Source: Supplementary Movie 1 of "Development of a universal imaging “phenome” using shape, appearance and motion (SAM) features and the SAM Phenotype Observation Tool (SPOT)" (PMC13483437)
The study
The authors build a fixed set of image measurements of an object's shape, appearance and motion, plus an analysis workflow (SPOT), and test them on public image and video datasets.

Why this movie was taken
It shows the input data for a single-cell test of SPOT, from the public 2D Cell Tracking Challenge; no treatment is compared. Top row: two videos of glioblastoma-astrocytoma U373 cells (label PhC-C2DH-U373), grey, one frame every 15 min, scale bars 50 µm. Bottom row: two videos of computer-simulated, fluorescently labelled HL60 leukaemia cells (label Fluo-N2DH-SIM+), white on black, scale bars 10 µm; the frame interval is not stated. Outlines are the supplied reference segmentations. Outline colour marks the identity of a tracked cell, not a measured value. Cells partly outside the field are not outlined, and their tracks are cut there. Each panel has its own frame counter, and the counters end at different numbers.

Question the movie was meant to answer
How do the shape, appearance and position of individual cells change over time in each dataset?

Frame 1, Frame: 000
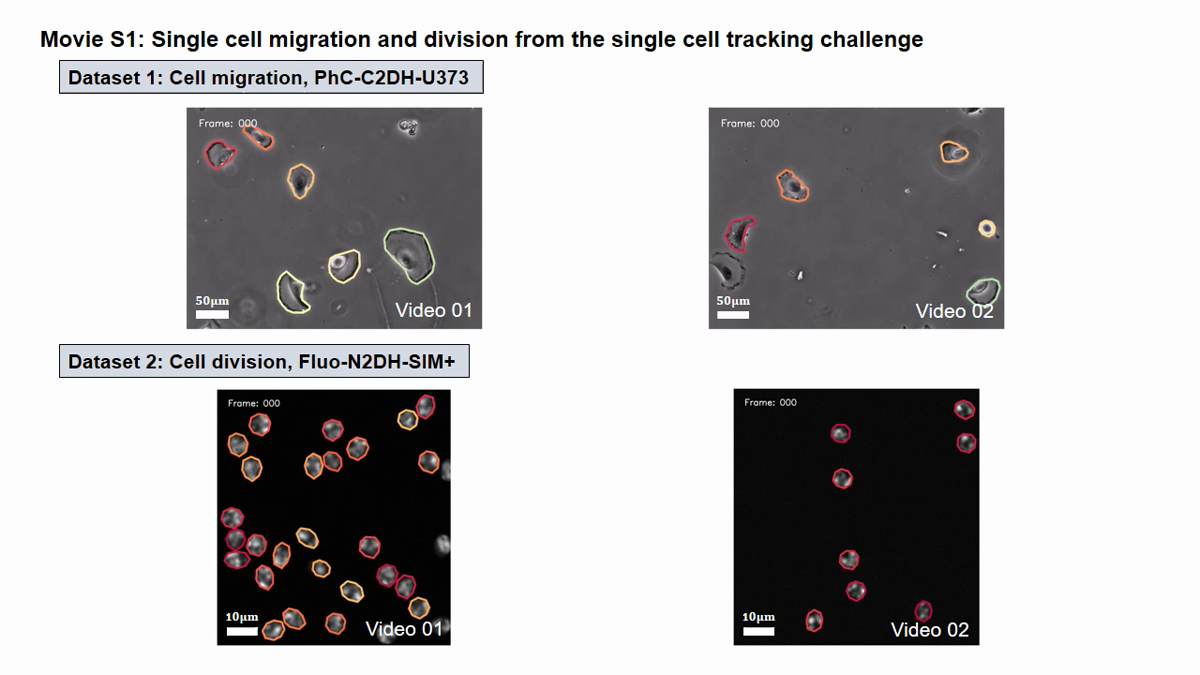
Two very different systems share this movie. The U373 glioblastoma-astrocytoma cells are living, adherent cells. In such cells, actin polymerisation normally pushes a thin lamella forward, adhesions grip the substrate, and myosin contraction pulls in the rear, so shape and movement are coupled. The HL60 objects are a computer model. They are about 7 µm across, and in this benchmark they represent stained nuclei, so their texture mimics chromatin and any movement or division follows programmed rules. No treatment is applied; the movie asks how each cell's shape, appearance and position change over time.

At the start, the U373 cells are sparse and mostly not touching, so neighbours probably constrain them little. Several are already polarised: crescent and fan shapes, with a broad convex margin opposite a concave or narrow side, suggest a lamella and a trailing rear, although one frame cannot show direction. The largest spans roughly 80 µm, while a small, compact, phase-bright cell in the second video is poorly spread, perhaps rounded for division or weakly attached.

The simulated nuclei are round to oval with patchy bright chromatin-like spots. The first video is crowded, with some nuclei touching, whereas the second holds only eight. None shows an obvious mitotic figure yet.

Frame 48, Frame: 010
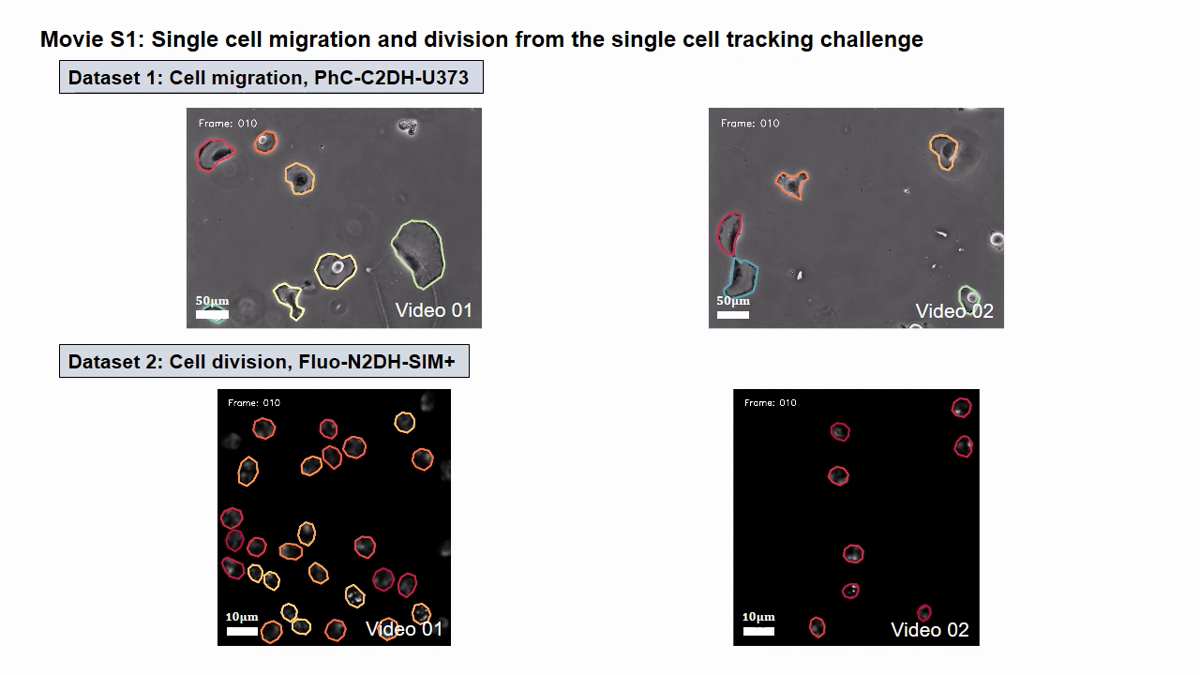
The simulated nuclei have begun dividing. In the crowded video, two nuclei gathered their stain into a few intense spots, mimicking mitotic chromatin condensation, and each is now a pair of smaller nuclei, tracked as new daughters. Two others have become similarly spotted, and one near the left edge has passed from spotted to elongated, so more divisions probably follow. In the sparse video, one nucleus has shrunk to bright dots without splitting. The other crowded nuclei dim together, probably because display contrast is rescaled to the condensed ones.

Over the same ten frames (2.5 h), the U373 cells mostly remodel rather than travel far. The lower-left crescent loses its broad lamella and becomes a narrow, branched cell, as does another in the second video, suggesting protrusion failed while some adhesions held. The largest keeps its fan, while the elongated cell near the top rounds up, then partly respreads without dividing. The compact bright cell stays round as it reaches the field edge, which weakens the mitosis reading and favours poor attachment.

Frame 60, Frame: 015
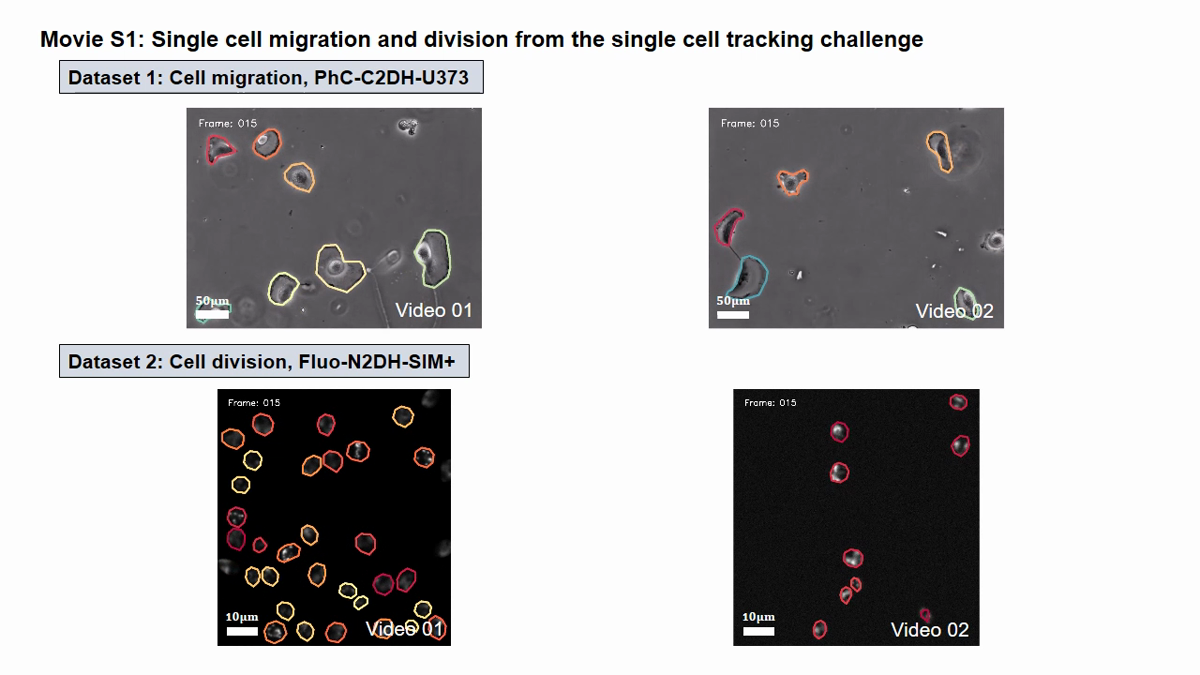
Myosin-driven retraction and new protrusion are probably alternating in the U373 cells over these 75 min. The largest cell draws its concave side out to a point and then loses it between frames 12 and 13, while its convex margin advances only slightly; it narrows, as expected when rear adhesions release faster than the front spreads. The hazy object beside it at the end drifted in, so it is not a shed fragment. The branched lower-left cell respreads into a crescent, so its failed protrusion was temporary. Its central neighbour also spreads, while the top-left crescent collapses. In the second video, two abutting cells separate as the lower one advances its convex margin, leaving a thin tether about 30 µm long, probably a retraction fibre. The compact bright cell at the right edge spreads a ragged lamella by frames 12–13 without visibly dividing, so its rounding was temporary.

The simulated nuclei follow a consistent sequence: spotted, elongated, split. The sparse video's condensed nucleus elongates by frame 13 and divides by 15. In the crowded video three more divide, and newly spotted nuclei suggest further divisions.

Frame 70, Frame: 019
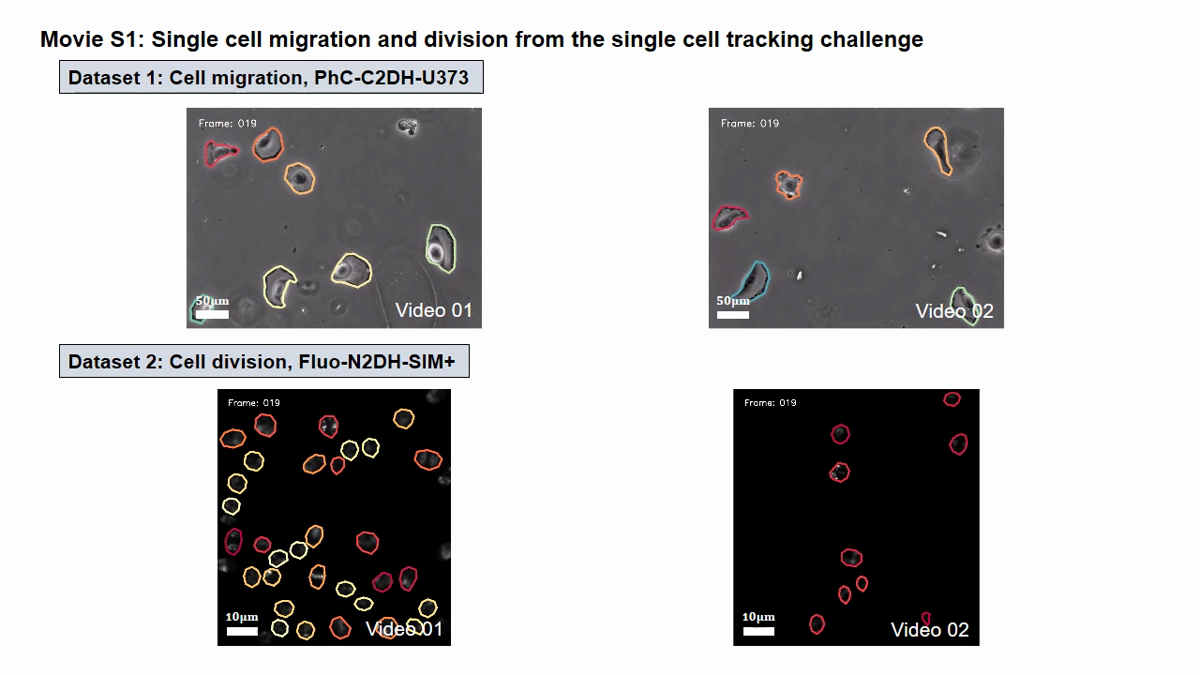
In the second U373 video, the tether between the two separated cells stretches from about 30 to 45 µm over frames 15–17 and is lost by 18. The upper cell's tethered tip was already drawing in, by roughly 4 and then 6 µm per frame, and withdraws about 9 µm as the tether goes, while its overall length stays near 50 µm. The tether may have carried some tension, but the retraction began before it was lost, so myosin-driven rear retraction is a sufficient explanation. The lower cell narrows as well, while the cell at upper right becomes a teardrop, its tail probably still adherent. In the first video, the central cell fills its notch and shifts toward the largest cell, which keeps narrowing. The hazy object has gone, supporting a floating particle.

The crowded nuclei continue dividing asynchronously: one spotted nucleus elongates at frame 16 and splits by 18. Another splits by 19, and at the left and bottom edges two elongated nuclei are each replaced by one small daughter, with its sister probably at the border. In the sparse video, the earlier daughters move apart, and one nucleus abruptly condenses at frame 19. All its neighbours dim simultaneously, which favours display rescaling over chromatin loss.

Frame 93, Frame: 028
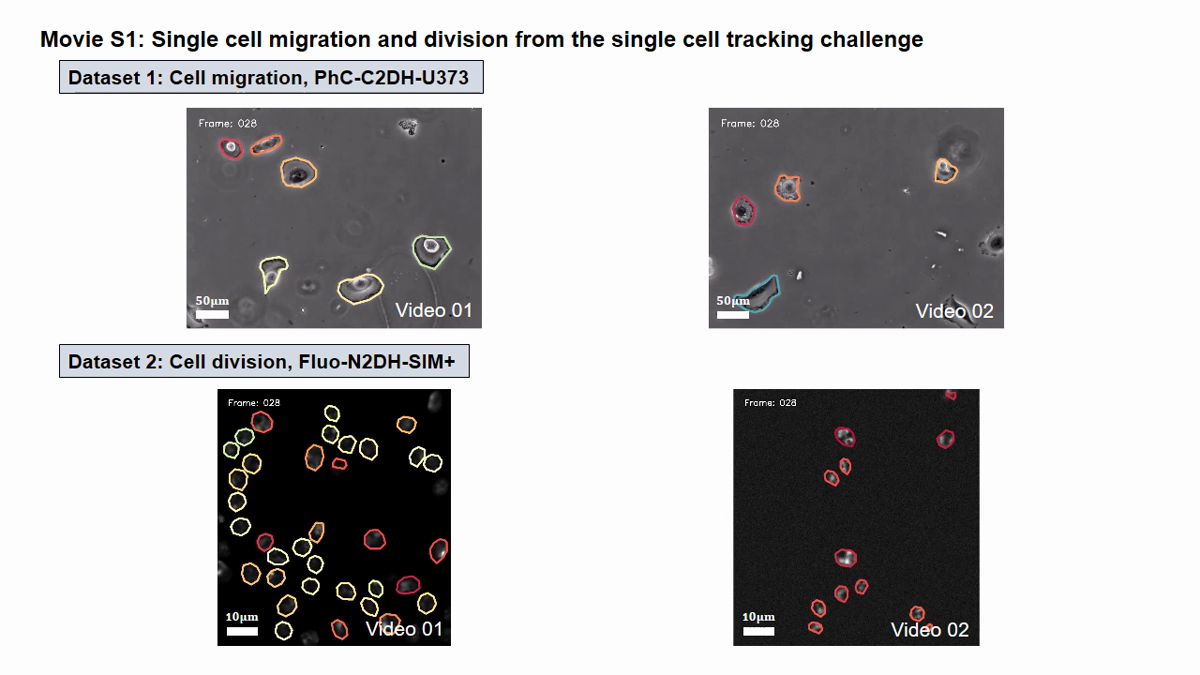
Repeated adhesion loss and respreading still dominate the U373 cells. In the second video, the teardrop cell stretches into a thin rod by frames 22–23, then shortens to a compact body by 26. Its narrow lower end stays put while the formerly broad upper end pulls in, so the tail probably held while adhesions at the other end failed under myosin tension. The upper of the two once-tethered cells elongates, then rounds out.

In the first video, the collapsed top-left crescent becomes a small phase-bright ball by frame 23. It has not divided by 28, so mitotic rounding and partial detachment both remain possible. The largest cell compacts by 26 and respreads by 28, the central cell broadens, and the lower-left crescent tapers.

In the sparse simulation, the condensed nucleus elongates and splits by 24, and another splits by 25. A small nucleus at lower right becomes spotted, then two-lobed, and is two nuclei by 28. The upper nucleus condenses at 24 and is elongating at 28 as background noise brightens, further supporting display rescaling. Crowded nuclei also keep dividing.

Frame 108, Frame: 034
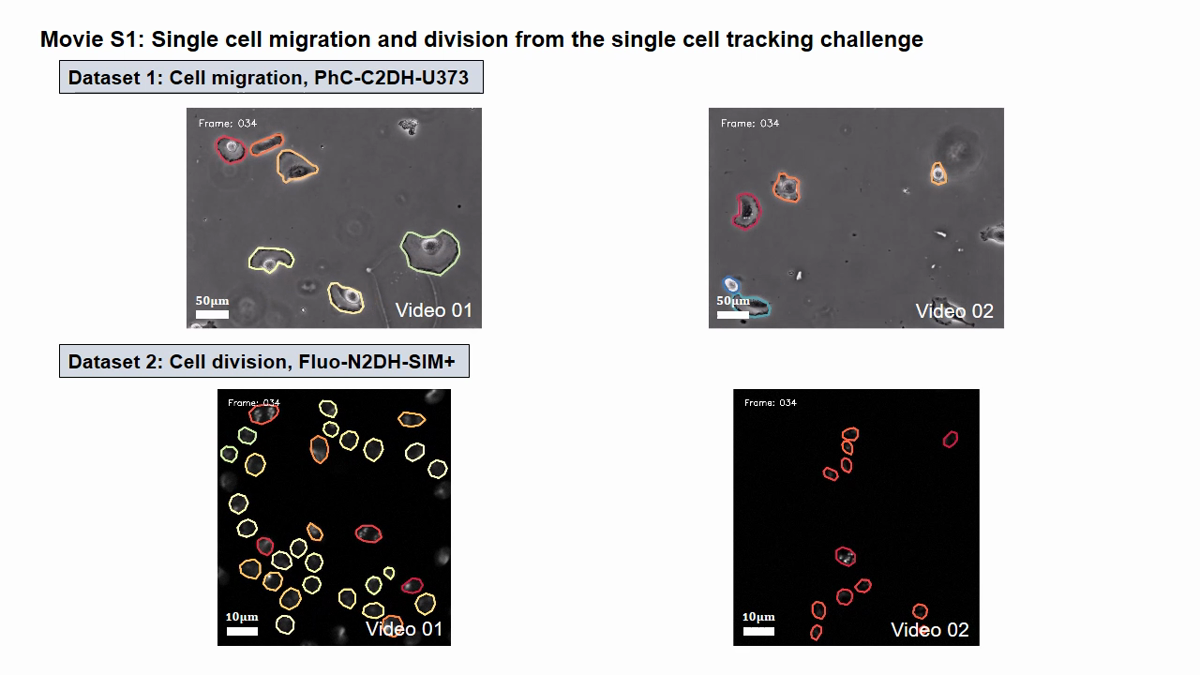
The far-right U373 cell in the first video is spreading strongly, widening from about 60 to 90 µm in 90 min. Its margins extend to both sides, so lamellar protrusion is probably outpacing retraction. Its central neighbour narrows, while the lower-left cell regains a crescent. The top-left ball spreads slightly without dividing, favouring temporary detachment over mitosis.

In the second video, a bright two-lobed body enters at the left edge by frame 30. It could be a cell in late cytokinesis or two loosely attached cells; between 31 and 32 the two lobes become one oval. The lobes did not separate, so completed cytokinesis is not shown, and an end-on or overlapping view of a pair remains possible. The cell it now touches retracts its far end between 33 and 34, but contact may not be the cause. The upper-right cell rounds and brightens as it loses spread area.

The sparse upper nucleus splits by 29, and the lower one condenses by 34. In the crowded simulation, three nuclei become spotted at 30–31 and are elongated by 33–34. A small nucleus appears and another vanishes without nearby splitting, probably crossing the modelled focal plane.

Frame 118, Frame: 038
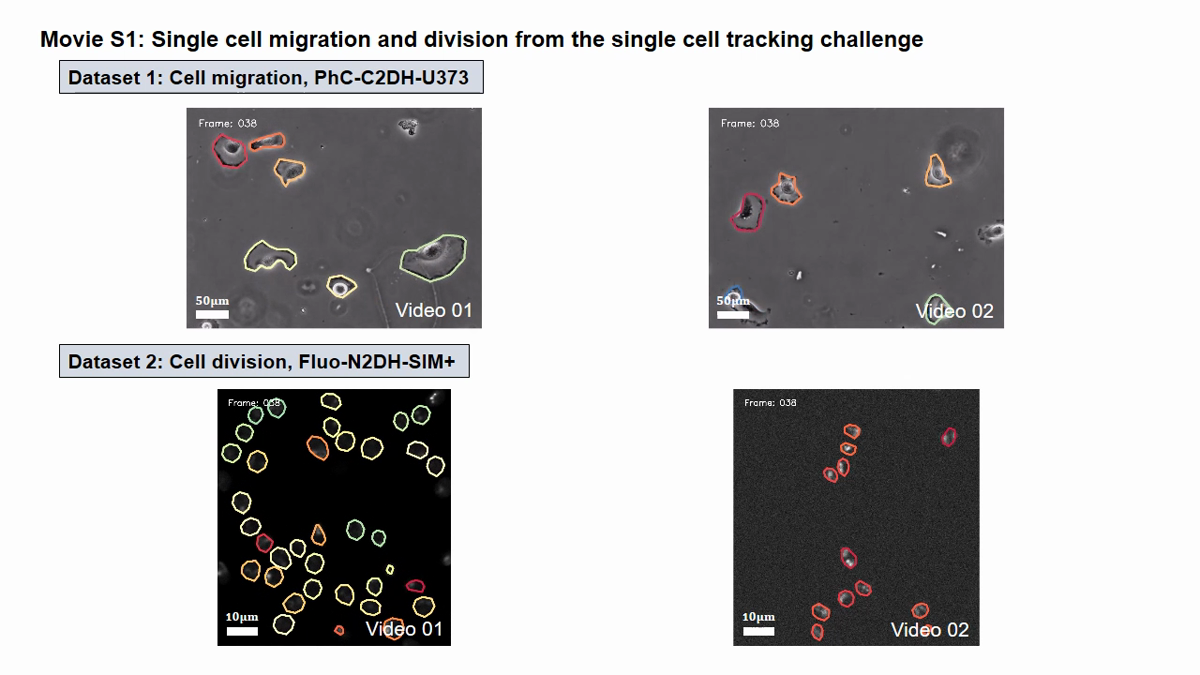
The far-right U373 cell converts its spreading into polarity over this hour. It was broad on both sides at frame 34, but now carries one long convex lamella with its nucleus near the opposite concave edge, probably because actin-driven protrusion has won on one side. The lower-left cell deepens its notch into a crescent, and the top-left cell keeps respreading. Between frames 37 and 38 the cell below it loses its broad extension, abrupt enough to suggest adhesion failure and myosin-driven recoil. The central cell rounds up.

In the second video, the upper-right cell respreads into a wedge, so its rounding was also reversible. The bright body stays a single compact body beside its neighbour, which weakens the cytokinesis reading.

In the sparse simulation, the condensed nucleus gathers its stain into a bar by 36 and two opposed masses by 37, anaphase-like, but has not split. Three crowded nuclei divide by 36. A small crowded nucleus shrinks without splitting, again consistent with leaving focus.

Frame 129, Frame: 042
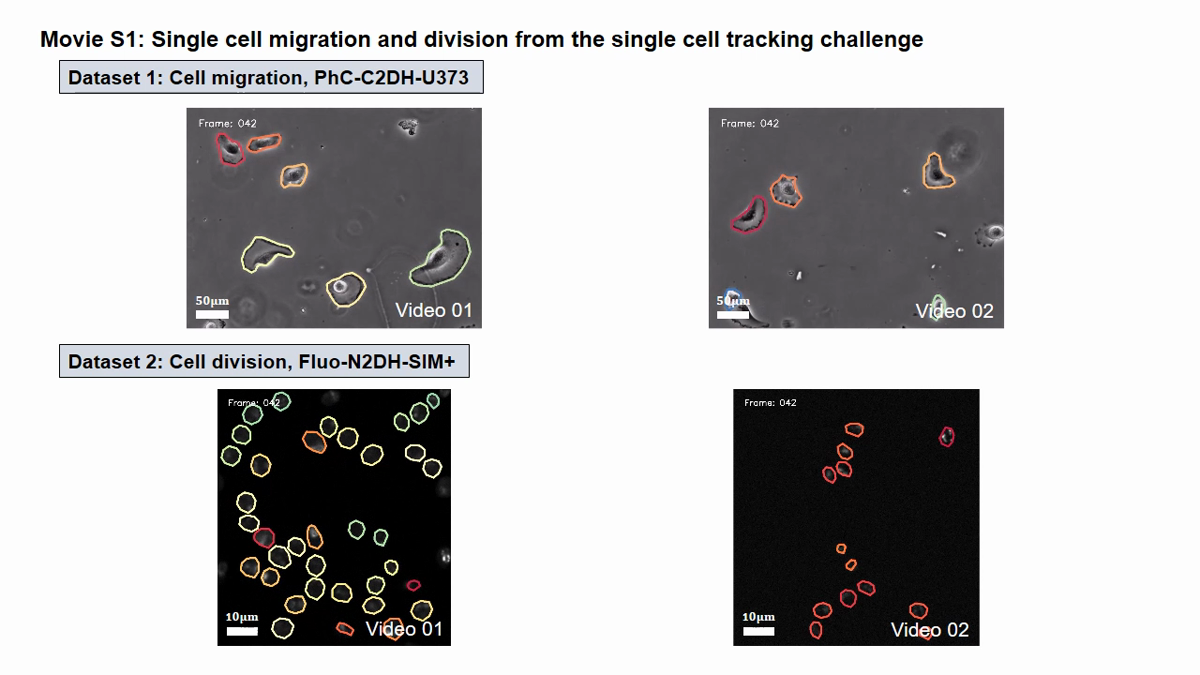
The far-right U373 cell is turning as a polarised crescent. Over this hour its left arm pulls in while its upper end and convex lamella advance, so retraction and protrusion now work together; its progress is still short, perhaps 10–20 µm. Its central neighbour respreads quickly after frame 40, extending a wide lamella away from an off-centre nucleus, so its rounding was reversible. The lower-left crescent loses its notch and tapers, and the top-left cell abruptly narrows again between 41 and 42, probably as adhesions release under myosin tension. In the second video, the left cell narrows into a curved crescent while the upper-right wedge extends a foot.

In the sparse simulation, the anaphase-like nucleus splits at 39. Its daughters start unequal but look similar by 41, so the inequality probably reflects focal depth or segmentation. The isolated nucleus condenses at 42 and the others dim, again suggesting rescaling. The crowded video shows no clear new division, but two small nuclei enlarge and another shrinks, consistent with modelled focus changes.

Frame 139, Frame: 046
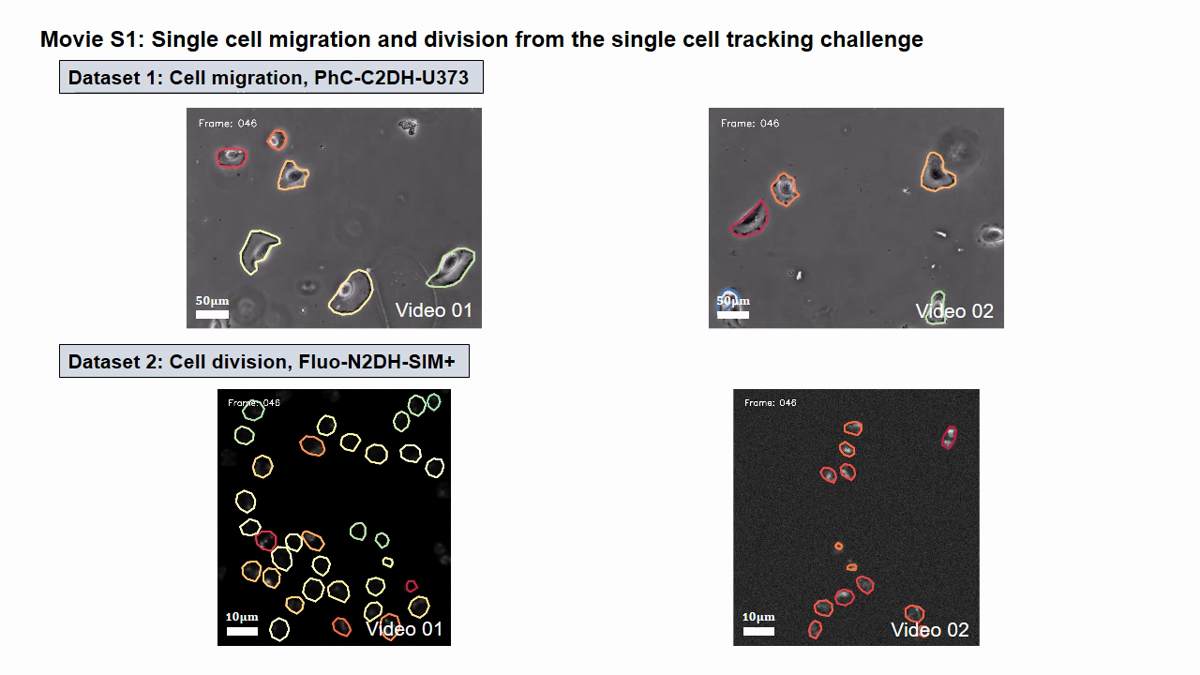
The far-right U373 cell loses the lead it had gained: its broad convex lamella and both ends draw in from frame 44, leaving a narrow oblique spindle by 46. Its turn was therefore not sustained, probably because contraction outpaced protrusion once front adhesions weakened. The central neighbour does the opposite, extending its lamella to roughly 80 µm with its nucleus left near the opposite margin. Near the top edge, the rod-shaped cell pulls in its left end and becomes a compact, phase-bright body at 46, more likely partial detachment than division. In the second video, the small cell at the bottom edge lengthens and broadens after 43, so it can still spread.

In the sparse simulation, the isolated nucleus gathers its spots at 44, then elongates into two masses at 45–46, anaphase-like but unsplit. Two small nuclei shrink, probably leaving modelled focus. The crowded video shows no clear division, but one nucleus toward the left becomes spotted at 44 and stays so, so a division probably follows. Nuclei at the left and top edges lose their outlines, probably by crossing the field boundary.

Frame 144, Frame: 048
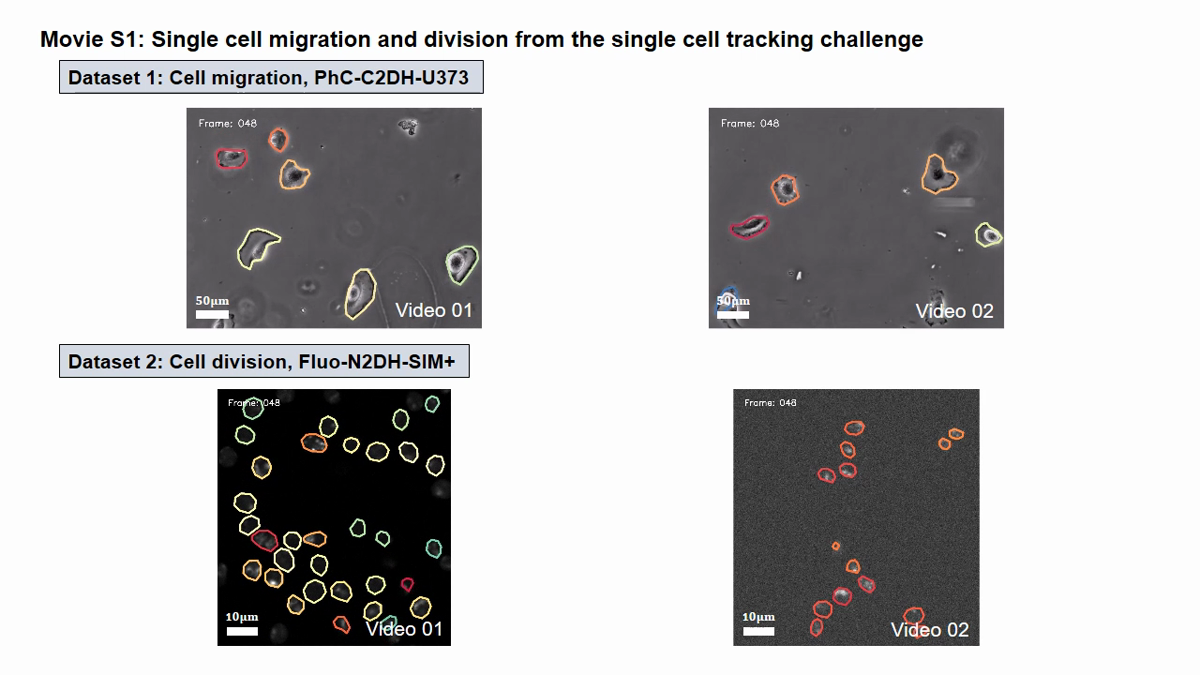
In the first U373 video, the central cell now shows a rear-release step: between frames 46 and 48 (30 min) its rear corner draws in by roughly 25 µm and the nucleus shifts about half as far the same way, while the far side hardly advances. Myosin contraction probably pulls body and nucleus toward the spread lamella as rear adhesions let go. The far-right spindle pulls in its lower end and compacts around its nucleus, extending the contraction begun at 44. In the second video, the left cell pulls in its upper end and becomes a thin, phase-bright crescent, again likely adhesion loss. A right-edge cell gains an outline and the bottom-edge cell loses its own while still visible, so these are boundary effects.

In the sparse simulation, the anaphase-like nucleus splits by 47 into two small, adjacent nuclei. The two mid-field small nuclei enlarge at 47, but one shrinks again by 48, as expected if focus or thresholding sets their apparent size. In the crowded video the spotted nucleus toward the left elongates by 47–48 without splitting, and a tiny nucleus disappears without splitting.

